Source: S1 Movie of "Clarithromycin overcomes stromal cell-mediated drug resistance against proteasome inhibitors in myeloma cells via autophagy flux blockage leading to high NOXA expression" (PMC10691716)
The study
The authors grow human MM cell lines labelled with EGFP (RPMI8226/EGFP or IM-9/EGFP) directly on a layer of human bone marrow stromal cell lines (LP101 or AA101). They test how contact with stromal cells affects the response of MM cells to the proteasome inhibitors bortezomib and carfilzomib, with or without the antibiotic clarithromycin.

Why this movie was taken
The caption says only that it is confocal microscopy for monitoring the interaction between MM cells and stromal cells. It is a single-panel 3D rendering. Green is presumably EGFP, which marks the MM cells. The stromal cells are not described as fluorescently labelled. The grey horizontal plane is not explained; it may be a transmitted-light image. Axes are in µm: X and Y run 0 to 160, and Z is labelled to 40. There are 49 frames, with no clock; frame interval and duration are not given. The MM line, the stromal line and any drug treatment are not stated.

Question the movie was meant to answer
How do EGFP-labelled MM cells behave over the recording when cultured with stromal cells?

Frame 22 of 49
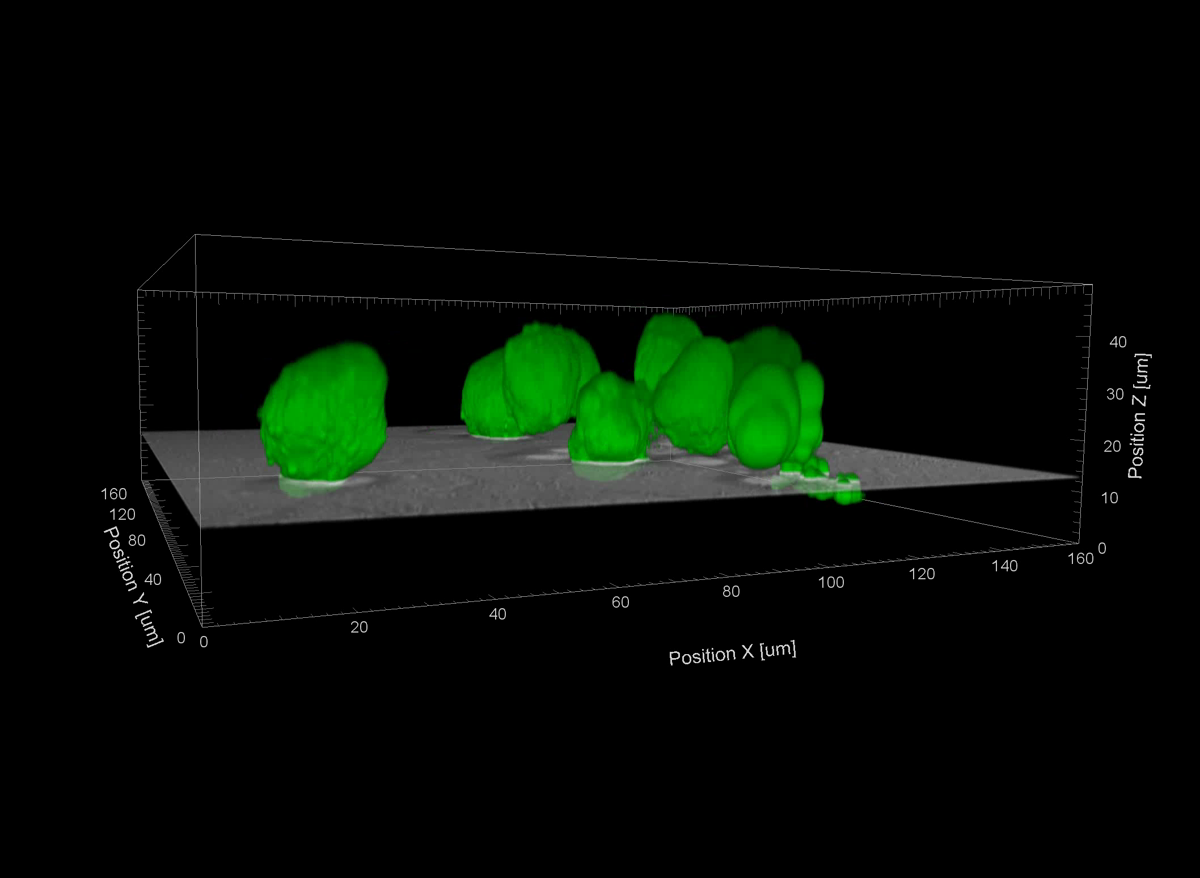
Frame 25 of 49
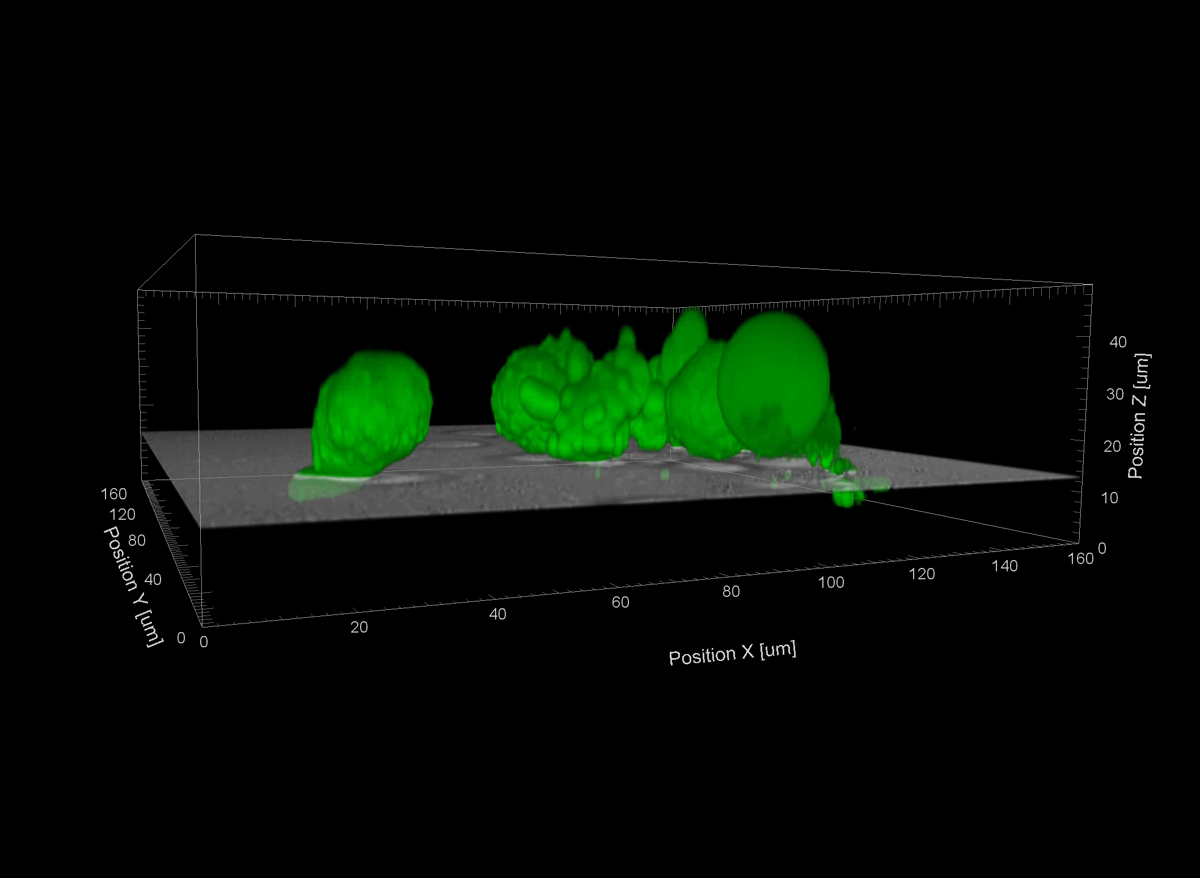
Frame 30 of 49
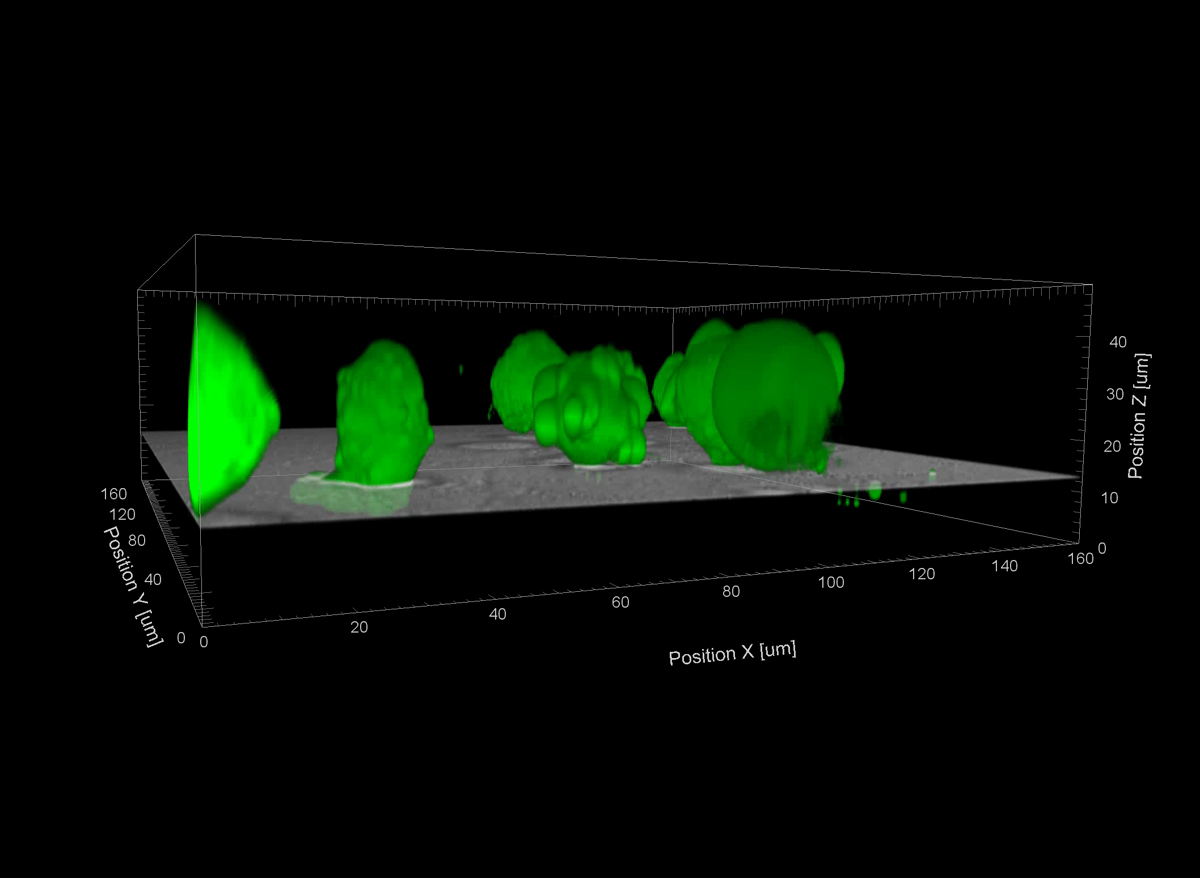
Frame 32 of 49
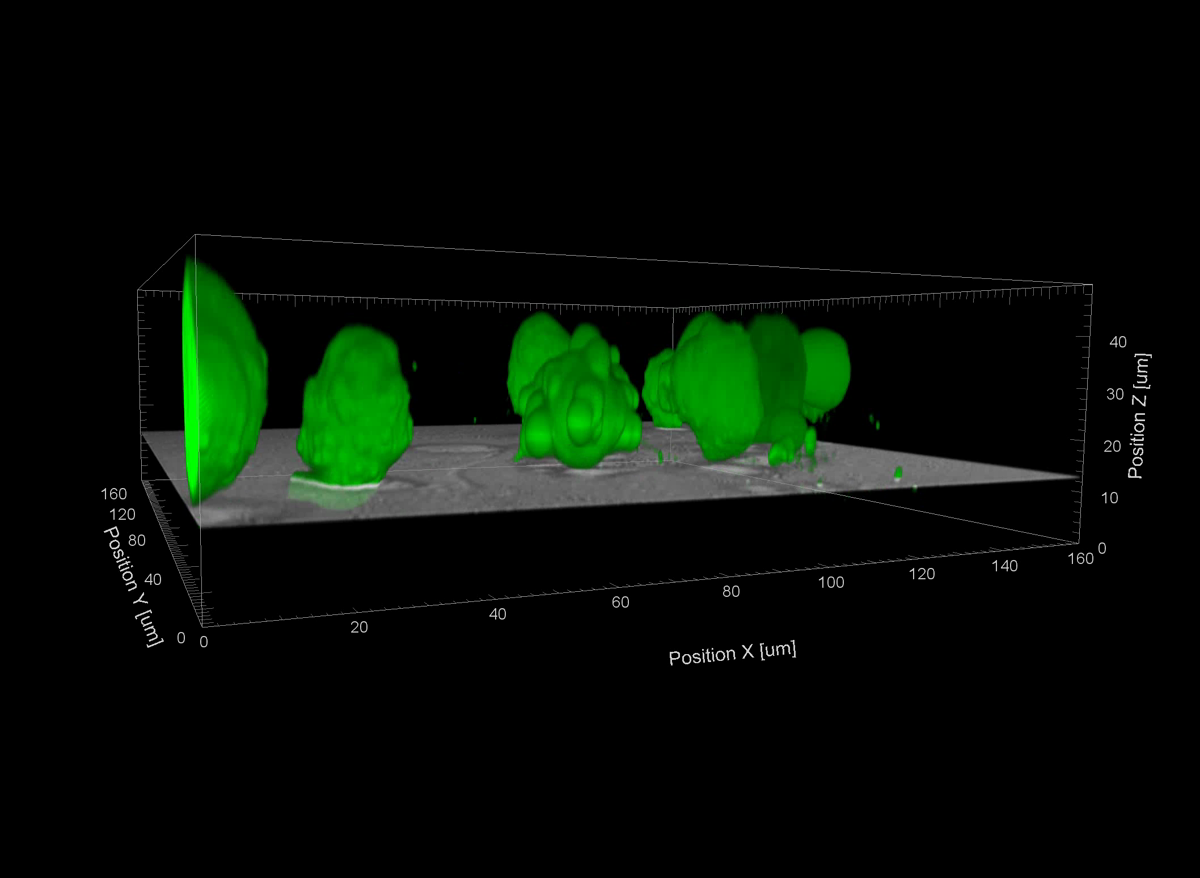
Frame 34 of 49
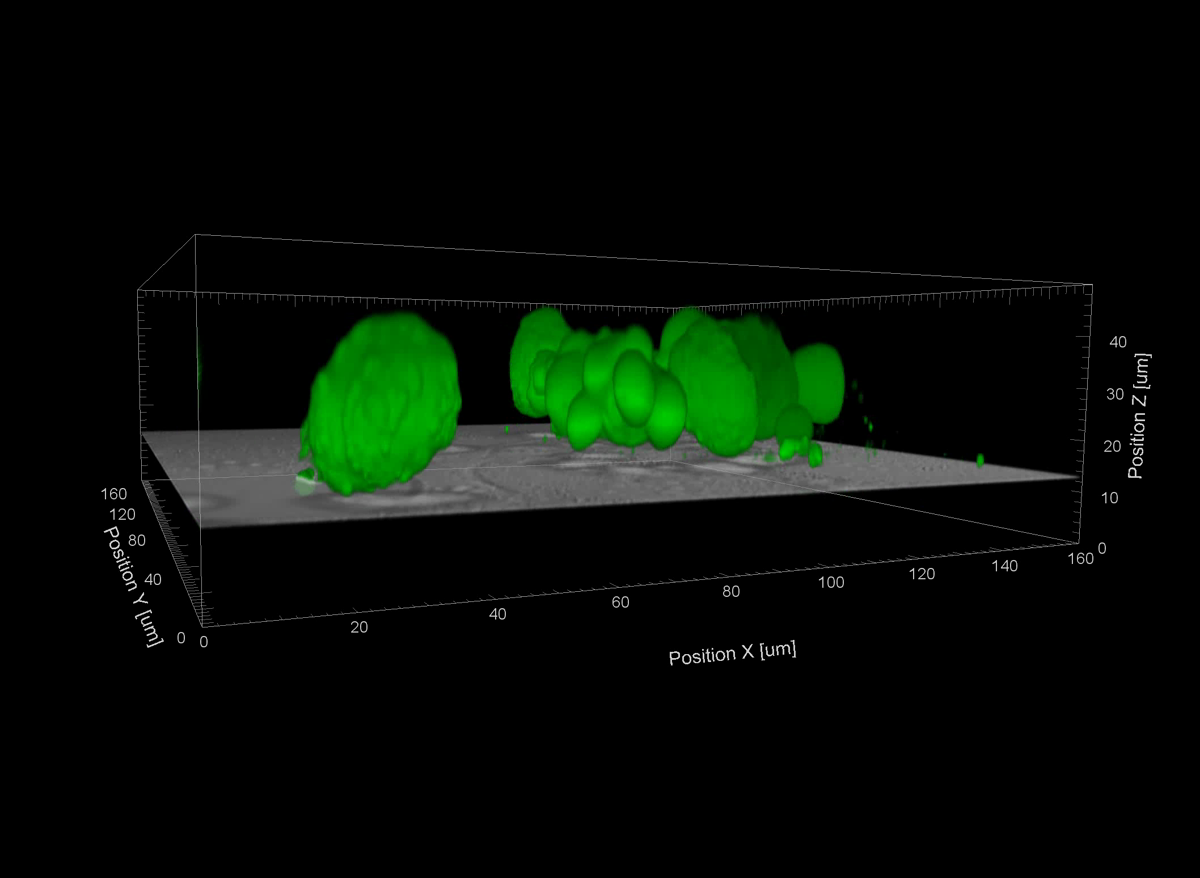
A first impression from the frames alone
Two death-like programmes in neighbouring cells of one culture. In frames: the front cell blebs while still standing on its foot (20-21), and within about three frames a single taut smooth balloon stands in its place. The central cell first loses its footing and rounds into a smooth glossy body (24), then blebs (25), and keeps many lobes to the end without becoming one balloon. Established: apoptotic blebbing can end in fragmentation or in swelling and secondary necrosis, and swelling forms of regulated necrosis also exist. Inference: adhesion state at onset, or different energy or caspase status, may select the route. With two overlapping cells this is only a lead.

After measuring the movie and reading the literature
Dying myeloma cells balloon or stay lobed
In one 3D movie, one myeloma cell bubbles, swells into a single balloon and then vanishes within one frame, while one nearby cell or small group bubbles and swells more slowly into several grape-like lobes; these look like one kind of death at two speeds, though nothing in the movie tests the cause.

No marker of death, no clock, no control and no second movie exist here, so cause and mechanism are untested. What follows rests on two structures: one cell that ballooned, and one lobed structure of one to three cells. They are RPMI8226/EGFP myeloma cells on LP101 stroma, with no drug stated.

The front cell's change is real. Until frame 20 it stands with a foot below the rendered plane. In frame 21 it is covered in lobes; in 22 a smooth ovoid arises among them, with the remainder of the cell and foot fragments alongside, so the balloon comes from this cell. It swells for about eight frames to roughly twice the apparent volume of the original cell, becoming smoother and dimmer than a left-cell region that kept its brightness to frame 29. It is there in frame 31 and gone in 32, an ending the first reader missed. The authors report that dead cells of this line quickly lose EGFP, so rupture is likely, but detachment is not excluded and a whole-region difference measure gave no unique peak there.

The central cell retracts its foot, is smooth in frame 24 and lobed in 25. Attachment does not cleanly separate the two: the front foot's visible area had fallen from 1058 to 226 pixels in its first blebbing frame, and the smooth central cell still touched the plane. Its lobes are not frozen, but their late growth is modest: 1.35 and 1.48 fold over frames 40-49 for the two lobes measured, with a dip at 46, while a free spherule nearby kept its size. Larger growth between 30 and 40 lacks that control. Against a single sequence, the lobes neither merged nor burst by the end. A neighbour overlaps the cluster, and a third smooth body, of untraced origin, fades gradually.

One sequence at two speeds (retraction, blebbing, swelling, loss) is the best account, at about 55%; two programmes remain possible.

The paper does not describe this; the figures opened (1, 2, 4, 5, 7 and S1) show no dying cells. Both endings are known: blebbing macrophages balloon or fragment depending on gasdermin E, and balloon-like death occurs in myeloma, though RPMI-8226 is called gasdermin-E-lacking there and secondary necrosis can proceed without it. What is left is a 3D example and a question: does early dominance of one bleb predict quick loss?

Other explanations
(1) Two different death routes in neighbours (first reader): about 15%. For: 1 balloon lost in one frame against 1 structure still lobed about 24 frames after onset. Against: shared foot loss and small-bleb onset, continued if modest lobe growth. Undecidable without caspase/RIPK1 tests.
(2) Adhesion state selects the route: about 5%. Needs many cells sorted by attachment; only 2 here. Against: the front foot's visible area had already fallen about 80% in the first blebbing frame, so the attached/detached contrast is weak.
(3) The lobed mass is several cells close together, so the contrast is partly a counting problem: about 18%, and a likely contributor. For: a textured neighbour merges with the outline at 25-26.
(4) The balloon is another cell moving in: about 3%. Against: it forms among the lobes with the remainder beside it.
(5) Rendering artefact: about 4%. Clipping makes bright flat cells at the volume face (frames 5-8, 29-36, 41-46); against: the balloon is unsaturated and changes smoothly over about eight frames. Depth and shading could contribute to its dimming.
Cause is separate and untested: phototoxicity, spontaneous death or unstated drug; the movie description mentions no drug.

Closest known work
Nearest, passages read: PMC5216131, confocal time-lapse of etoposide-treated macrophages; all start with blebbing, DFNA5/GSDME-positive cells end in ballooning secondary necrosis, knockouts only bleb and fragment. Same two outcomes after the same onset; differs in being set by genotype, not between neighbours of one clone. Left as new here: only a 3D example in myeloma on stroma, 1 balloon and 1 lobed structure.
PMC13526420 (passages read): balloon-like GSDME-dependent death in myeloma; calls RPMI-8226 GSDME-lacking and GSDMD-expressing. Phase-contrast, not followed in time. Makes the GSDME switch unlikely here, untested in this clone.
PMC12697764 (passages read): secondary necrosis can proceed without GSDME.
PMC6288192 (passages read): GSDME loss does not increase apoptotic-body formation in Jurkat or THP-1.
PMC12401683 (passages read): NINJ1 controls stability of large apoptotic bodies.
PMC11057410 (abstract only): INA-6 myeloma cells attaching to and leaving stromal cells.

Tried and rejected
Balloon as an incoming cell: rejected. Saturation or clipping as its source: rejected. First front-foot count used too low a window and gave zeros; redone with a fitted plane edge that detects the foot in every frame from 8 to 20. Whole-mask frame difference gave no unique peak at 32 (23.2, against 24-34 in 21-24 and 24.9 in 35), so the disappearance rests on direct view and a local patch. Cluster area was confounded by passing bright cells and the window edge, showed no clean growth, and was not used. The first claim of sevenfold lobe growth was narrowed: with the free spherule as size control it is 1.35x and 1.48x over frames 40-49. Eight searches found no report of this contrast in myeloma on stroma; open-access titles and abstracts only.

